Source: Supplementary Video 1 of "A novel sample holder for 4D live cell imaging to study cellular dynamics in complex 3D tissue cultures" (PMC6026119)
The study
The authors 3D-print a holder that hangs a permeable membrane insert just above a glass bottom dish, so that living cells on both faces of the membrane can be filmed by confocal microscopy without fixing them or removing the membrane.

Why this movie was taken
It is a first test of the holder with one cell type, before co-cultures. Human blood monocyte-derived macrophages (MDM), labelled with a fluorescent live-cell tracking dye (grey), were cultured alone on the upper (apical) or lower (basal, hanging) side of a PET insert with 3 µm pores. No other treatment is stated. The first frame is labelled "Apical" and the last "Basal", so the two conditions seem to be shown one after the other, as separate fields. Z-stacks (2 µm slices, 20x objective) were taken every 15 min and shown as mean intensity projections. Thin coloured lines are 2D cell tracks from TrackMate; their colour code is not stated. Scale bar 50 µm. No clock is printed; total duration is not stated.

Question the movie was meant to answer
Can living macrophages be followed over time on each side of the membrane, and how do their shape and movement compare?

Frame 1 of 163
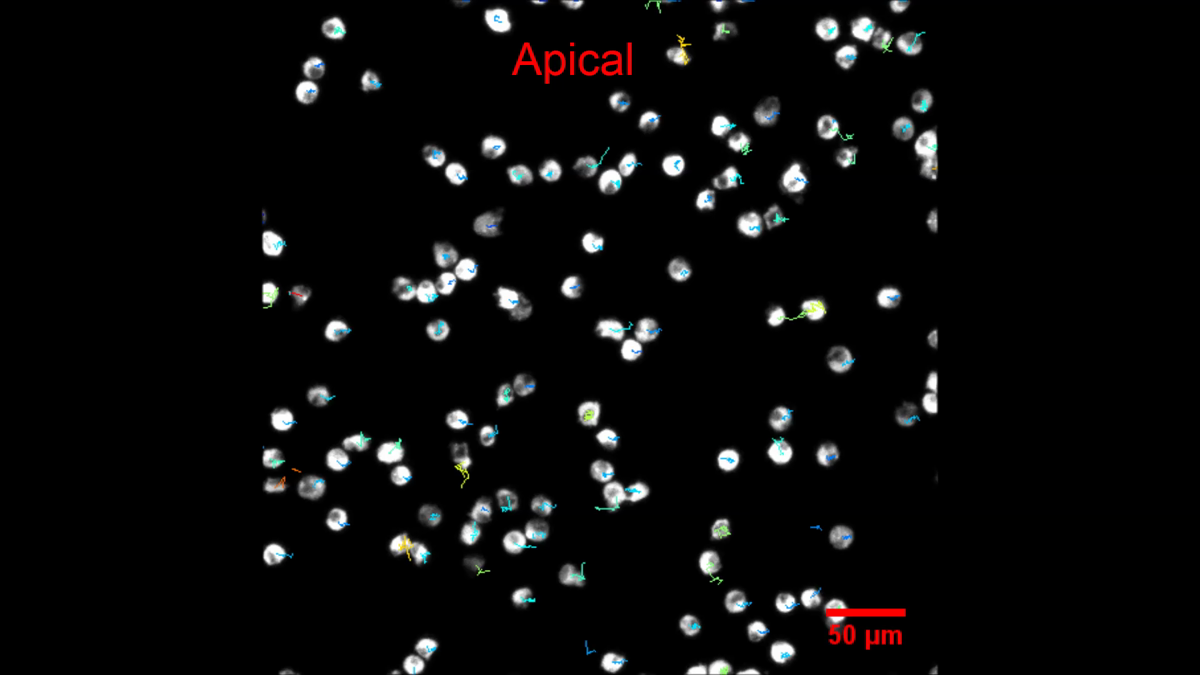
These are human macrophages, differentiated from blood monocytes and sitting alone on the upper face of a porous PET membrane. Macrophages normally adhere through integrins, push out actin-driven ruffles and lamellipodia to spread, crawl and sample their surroundings, and pull the rear forward with myosin. The 3 µm pores let medium and solutes through; a macrophage could cross only by squeezing its nucleus hard. The experiment asks whether cells standing on the membrane and cells hanging beneath it can both be followed alive, and whether they differ in shape and movement.

At the start, the apical cells are mostly rounded and weakly spread. Most are compact discs about 12 to 18 µm across, scattered singly or in small loose groups. The tracking dye is retained, which suggests intact membranes, and dimmer patches inside many cells are probably nuclei or vacuoles. A minority have ragged or lobed edges, probably ruffles or short protrusions, so some cortical activity is likely. No cell is strongly elongated.

Movement cannot be seen in one frame, but the overlaid tracks, apparently drawn from later time points, mostly span a cell diameter or less, predicting local wobbling with a few longer excursions. Many share a sideways bias, which could be sample drift rather than directed migration.

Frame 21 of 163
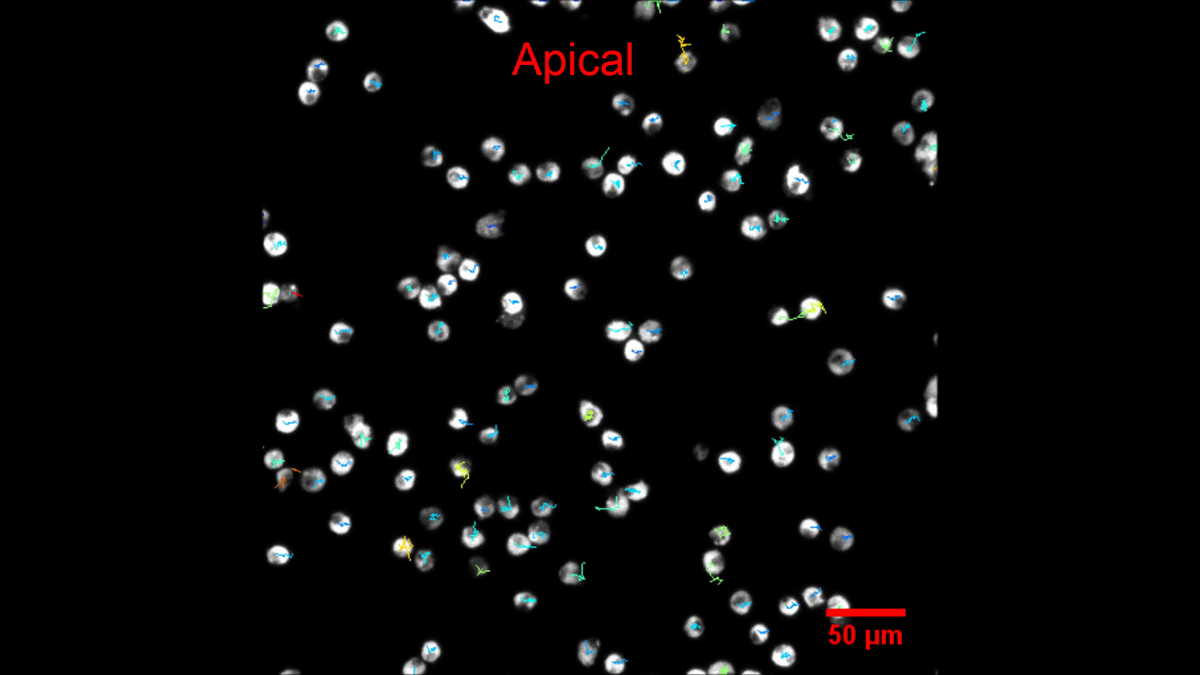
The apical macrophages stay loosely anchored: they keep reshaping their edges, but almost none travels. Most shift by only 2–3 µm, and mostly the same way as their neighbours, which strengthens the earlier suspicion of drift rather than directed migration.

True cell motility shows in the exceptions. One dim macrophage at the left edge moves about 7 µm against the shared shift and stops against a brighter neighbour, mostly in the first half of the interval. In the lower left, a bright macrophage moves several micrometres away from its neighbours in the second half. Several cells that began ragged or lobed become compact; one in the lower left draws its dim upper part into its bright lower body. This is probably lamellipodia or ruffles being withdrawn by actomyosin contraction, so protrusions seem to be retracted rather than stabilised by adhesion. A dim, ragged cell also swings around its bright partner, with the two still touching.

About four bodies appear in the interior where none stood at the start, without crawling in across the membrane; one is a dim body against a bright lower-left cell. Another, near the bottom, is present by mid-interval and then shifts about 8 µm. That fits a cell settling from the medium, although cells could also enter the imaged depth; passage through pores is possible but not shown.

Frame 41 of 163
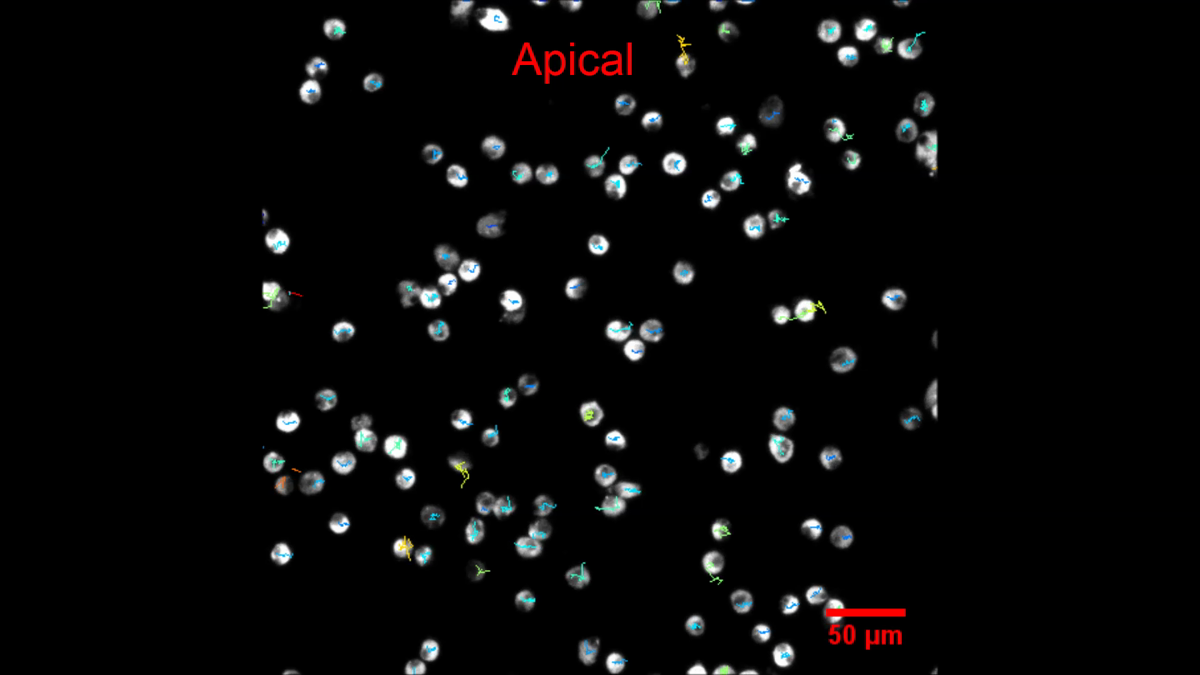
The apical macrophages remain anchored but not inert: they remodel their cortex and shuffle against close neighbours, while isolated cells shift only about 1–2 µm. The dim cell at the left edge, which had stopped beside its bright neighbour, moves again and partly overlaps it by mid-interval, then changes little. In the lower centre, two pairs close up by a few micrometres. Contact adhesion, or local cues released by neighbours, could favour this, but random crawling in a crowded area could also produce it.

Shape changes go both ways. One compact, bright macrophage in the lower left, the one that had drawn in its dim part, turns into a dim, ragged fan, probably by spreading or extending a lamellipodium, although a change in height would also alter the projected signal. Near the left edge, a ragged cell rounds up. The dim body that appeared against a nearby bright cell now separates into a distinct lumpy body beside it, with the two still touching. They are probably two cells, one newly arrived, or a cell with shed or bulging cytoplasm; division is less likely, since these macrophages rarely proliferate.

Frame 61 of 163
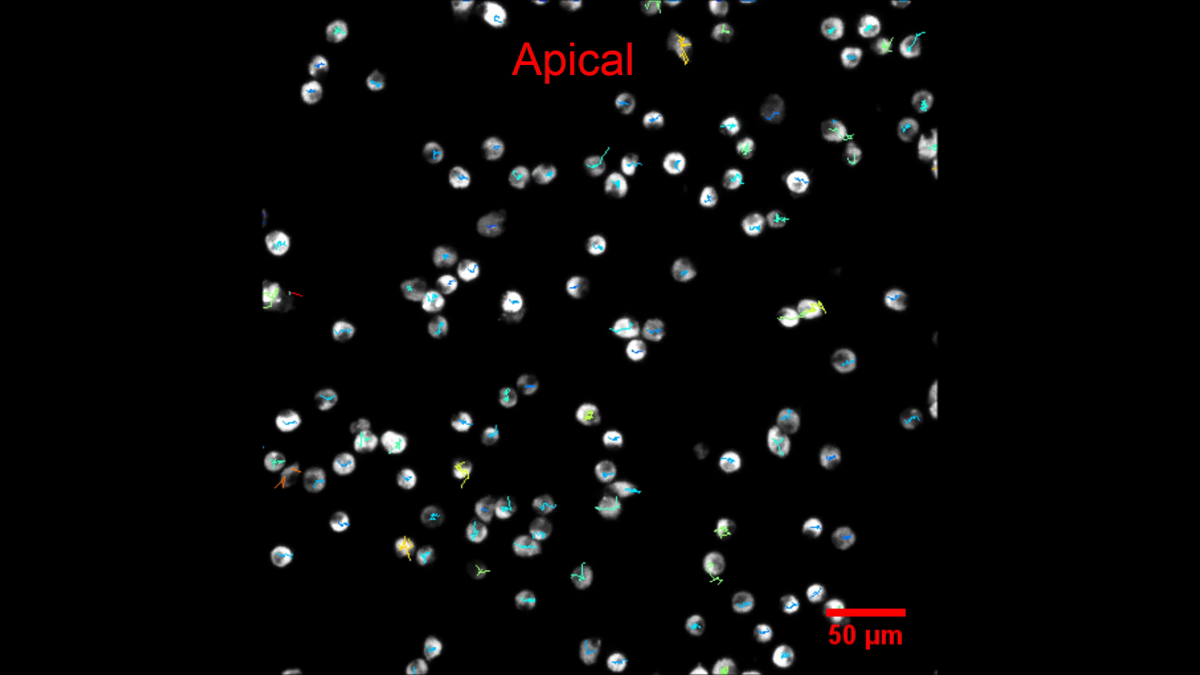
A small motile minority of apical macrophages now cycles between spreading, crawling and rounding up, while most cells stay rounded and within 1–3 µm of where they were. One macrophage near the top travels about 12 µm, mostly in the second half, and changes from compact to a ragged, angular shape. Near the left edge, another becomes dim and drawn out as it moves about 8 µm into the gap between two neighbours. Both fit actin-driven protrusion followed by rear contraction.

At right of centre, a macrophage first elongates toward its neighbour and then meets it, so an active protrusion probably made the contact. Other pairs also close up, but chance encounters remain possible.

The dim fan in the lower left becomes compact and bright again late in the interval, so that shape change was reversible. Another cell loses its bright knob early. These protrusions apparently fail to mature into lasting adhesions.

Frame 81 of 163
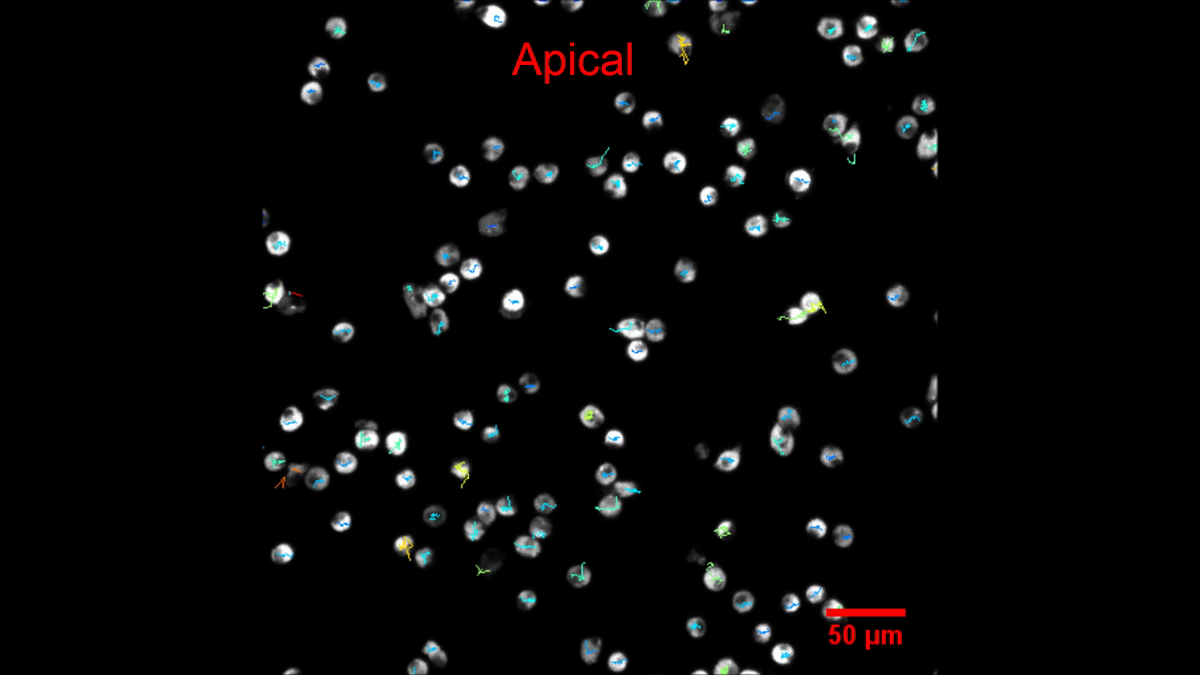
The motile minority of apical macrophages remodels its contacts while most cells stay rounded and nearly fixed. At upper right, one macrophage closes on its neighbour by about 9 µm, touching it by mid-interval and then becoming bright and wedge-shaped. In the left cluster, a dim, rounded macrophage slides about 7 µm in the second half and spreads into a ragged body in the gap between its bright partner and the cell below, one of the larger moves of the interval. At the left edge, the dim macrophage slides out from under or over the bright cell it had overlapped, but stays in contact with it, so the pair rearranges without clearly separating. The pair joined earlier, right of centre, pivots but stays together.

Protrusive activity also starts in previously compact cells. One at right of centre progressively grows pointed ends yet barely moves, probably because actin pushes out the edge without enough traction or rear release. Two others, near the top and lower left, become broader and dimmer, which fits flattening, although some dye loss may add to it. The earlier 12 µm traveller extends sideways, then returns and rounds up.

In the lower right half, a macrophage moves about 9 µm, mostly late, and faint material appears near its former position; this could be a trailing remnant, shed fragments or another cell.

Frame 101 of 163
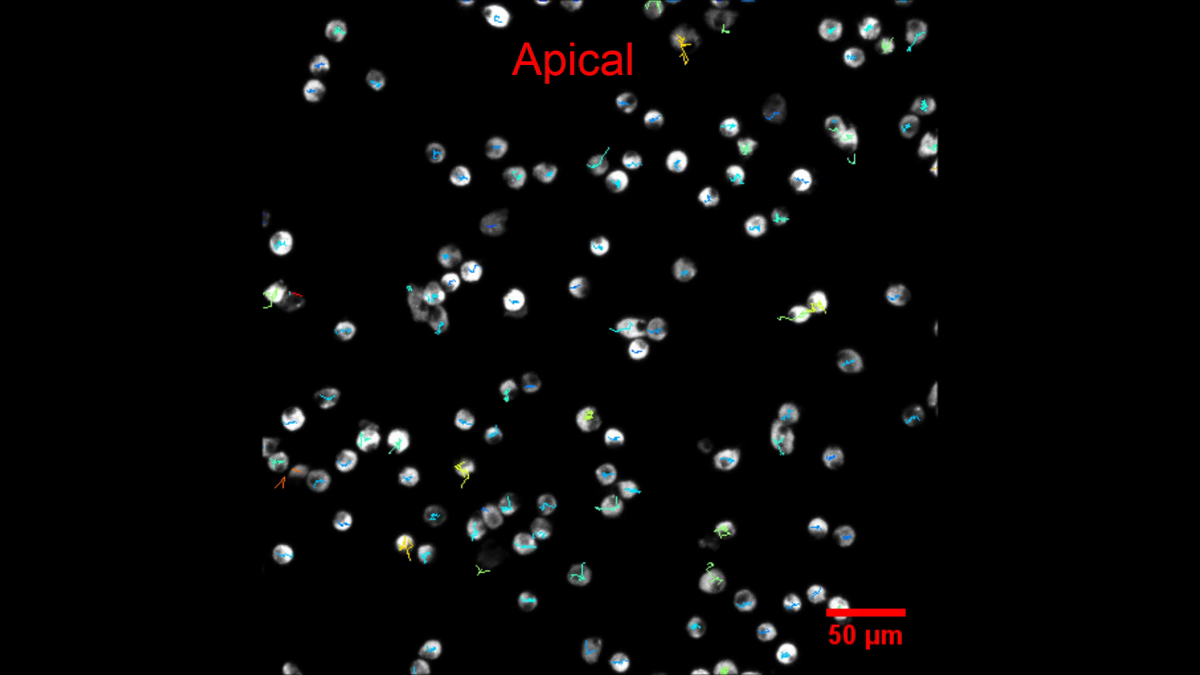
The motile minority of apical macrophages still extends and retracts its edges without lasting polarity, while most cells stay rounded and in place. The former 12 µm traveller near the top spreads again by mid-interval into a broad, dim, ragged form. At lower left, another briefly elongates, then rounds up. Right of centre, the cell that had grown points withdraws them into a smooth oval. This fits actin-driven protrusion reversed by actomyosin contraction before adhesions mature.

Contacts can tighten or simply persist. The upper-right pair presses closer, and in the left cluster the ragged macrophage stays spread in its gap while the rounded cell below broadens against it. The bright pair right of centre moves about 4 µm while joined, probably held by adhesion. An angular cell enters at the left edge.

The faint material in the lower right half moves about 13 µm in the first half, away from the macrophage I linked it to and toward the one above, then nearly stops. That weakens the attached-remnant idea; a dim cell or loose fragments are likelier.

Macrophages have together lost about 30% of their dye signal since the start, gradually and in most cells, so a dim cell is not necessarily a flattened one.

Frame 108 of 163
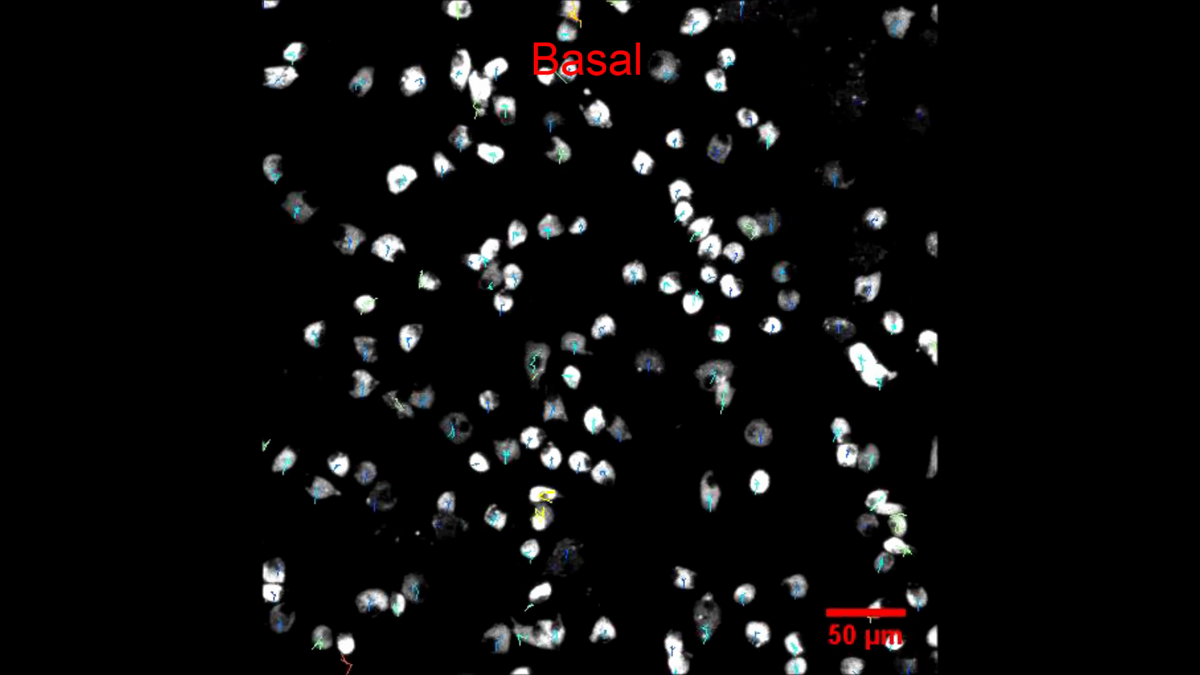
The movie now shows the other condition: macrophages hanging beneath the membrane, in a separate field. The differences from the last frame therefore compare two populations and are not a response over time.

Hanging cells have to hold on against gravity, so weakly attached ones may already have fallen away, although this field is, if anything, more crowded. Many basal macrophages look more engaged with their support than the apical discs did: they are angular, pointed or crescent-shaped, and several dim ones have broad, ragged edges. Among isolated cells, about a third are clearly longer than wide, against about a tenth on the apical side. This fits actin-driven protrusions anchored by integrins. Viewing from below, without the membrane in the light path, could sharpen their outlines, but cell edges are about equally sharp in the two fields, so blur alone is an unlikely explanation. The notches may be unlabelled nuclei, vacuoles or cup-like ruffles. Compact cells remain common, some in chains or clusters.

Granular material at upper right could be cell fragments or very thin cells. Most tracks, apparently drawn from the whole sequence, are short and share a bias along one axis, so stronger shape polarity need not mean faster migration; drift is likely here too.

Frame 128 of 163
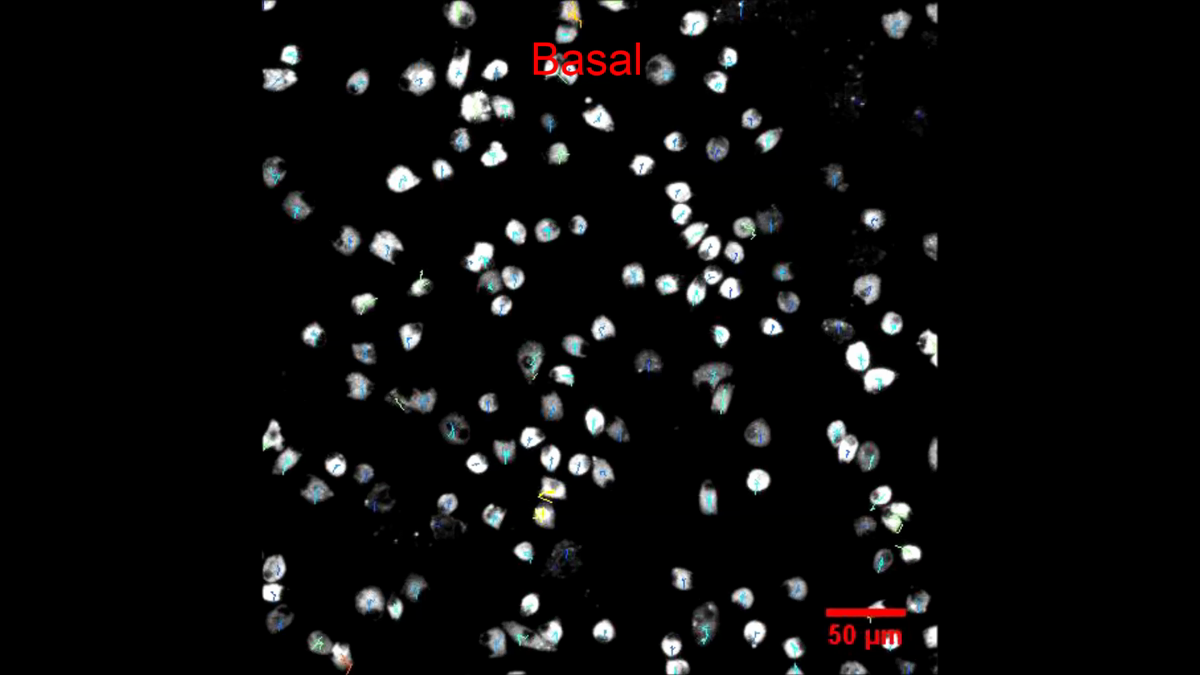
The hanging macrophages keep hold of the membrane while remodelling their edges: nearly all remain, and most shift only 1–3 µm, so adhesion resists gravity without driving sustained migration. The ragged crescent near the top becomes a compact disc, and a cell in the left-central group pushes a stalk toward its neighbours, then withdraws it. Actin-driven extension followed by actomyosin retraction would explain this. Angular shape is therefore often temporary, which weakens my earlier suggestion that it marks firmer anchoring.

A few cells move much farther, and two turn back. At lower left, a compact bright macrophage leaves its place; by mid-interval a bright crescent cups its neighbour about 20 µm away, and by the end a bright cell is back beside that neighbour. If these are one cell, it ran out and returned within two imaging steps. Near the bottom, left of centre, another moves about 15 µm toward a ragged group early, then draws back about 6 µm. Right of the upper centre, a third moves about 9 µm early to join a neighbour and stays.

Late in the interval, the bright elongated macrophage at upper left pulls away from the cell above, and a broad, lobed, granular body stands about 10 µm away against another cell; it could be one gathered cell or two overlapping ones. The bright elongated mass at right separates early into two bodies, probably touching cells rather than a division.

The granular material at upper right barely changes, favouring stuck fragments over active thin cells.

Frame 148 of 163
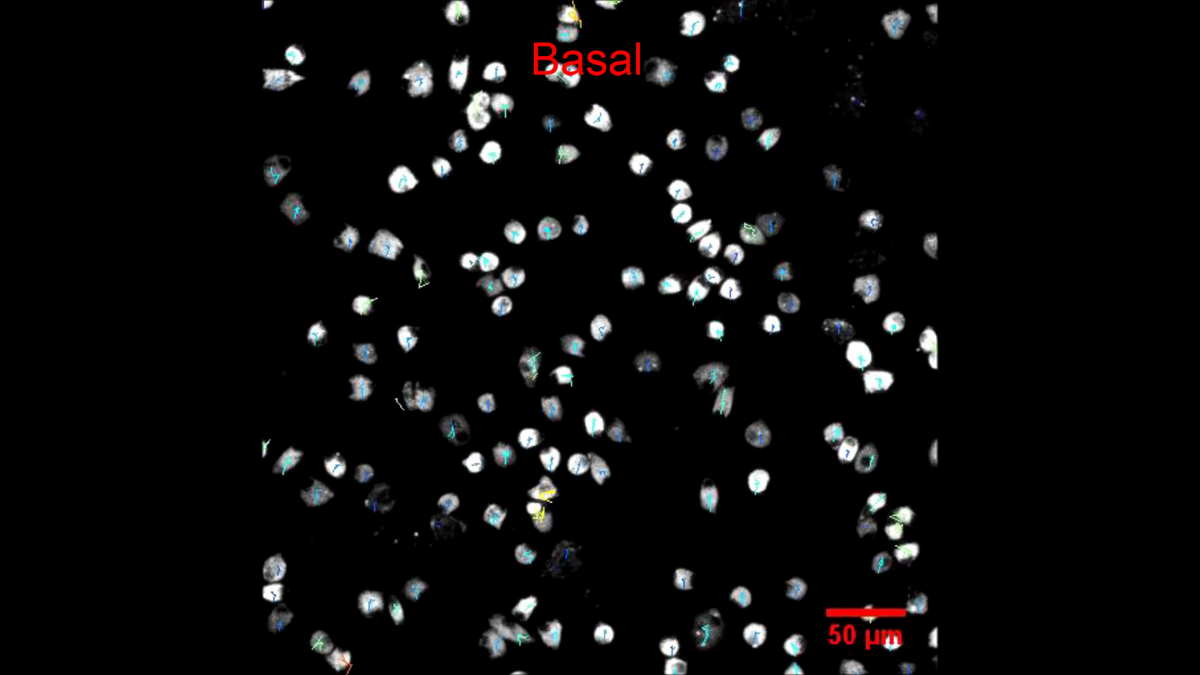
The hanging macrophages stay attached while a motile minority rearranges its contacts. Left of centre, one macrophage moves about 10 µm, mostly early, and ends up drawn out. Late in the interval, a dim cell lower left gathers its extended body against its neighbour. Near the bottom another leaves a bright neighbour early and overlaps the ragged cell on its other side. At the lower left corner, the bright cell that had returned to its neighbour lets go early and touches it again late. Extension, release of adhesions and actomyosin contraction would explain these moves.

Protrusions still reverse: near the top, a three-lobed cell smooths progressively into a disc, while its neighbour becomes pointed and shifts several micrometres. In the lower centre, a compact bright macrophage turns dimmer, broader and granular late in the interval, probably by starting to flatten or by losing dye.

The broad granular body at upper left lengthens, then resolves into two lobes, so it was probably two overlapping macrophages; division is less likely but not excluded. In the left-central group, the lobed cell also resolves early into two round bodies.

A small round particle beside an upper macrophage disappears late; engulfment is possible, but it may simply have detached.

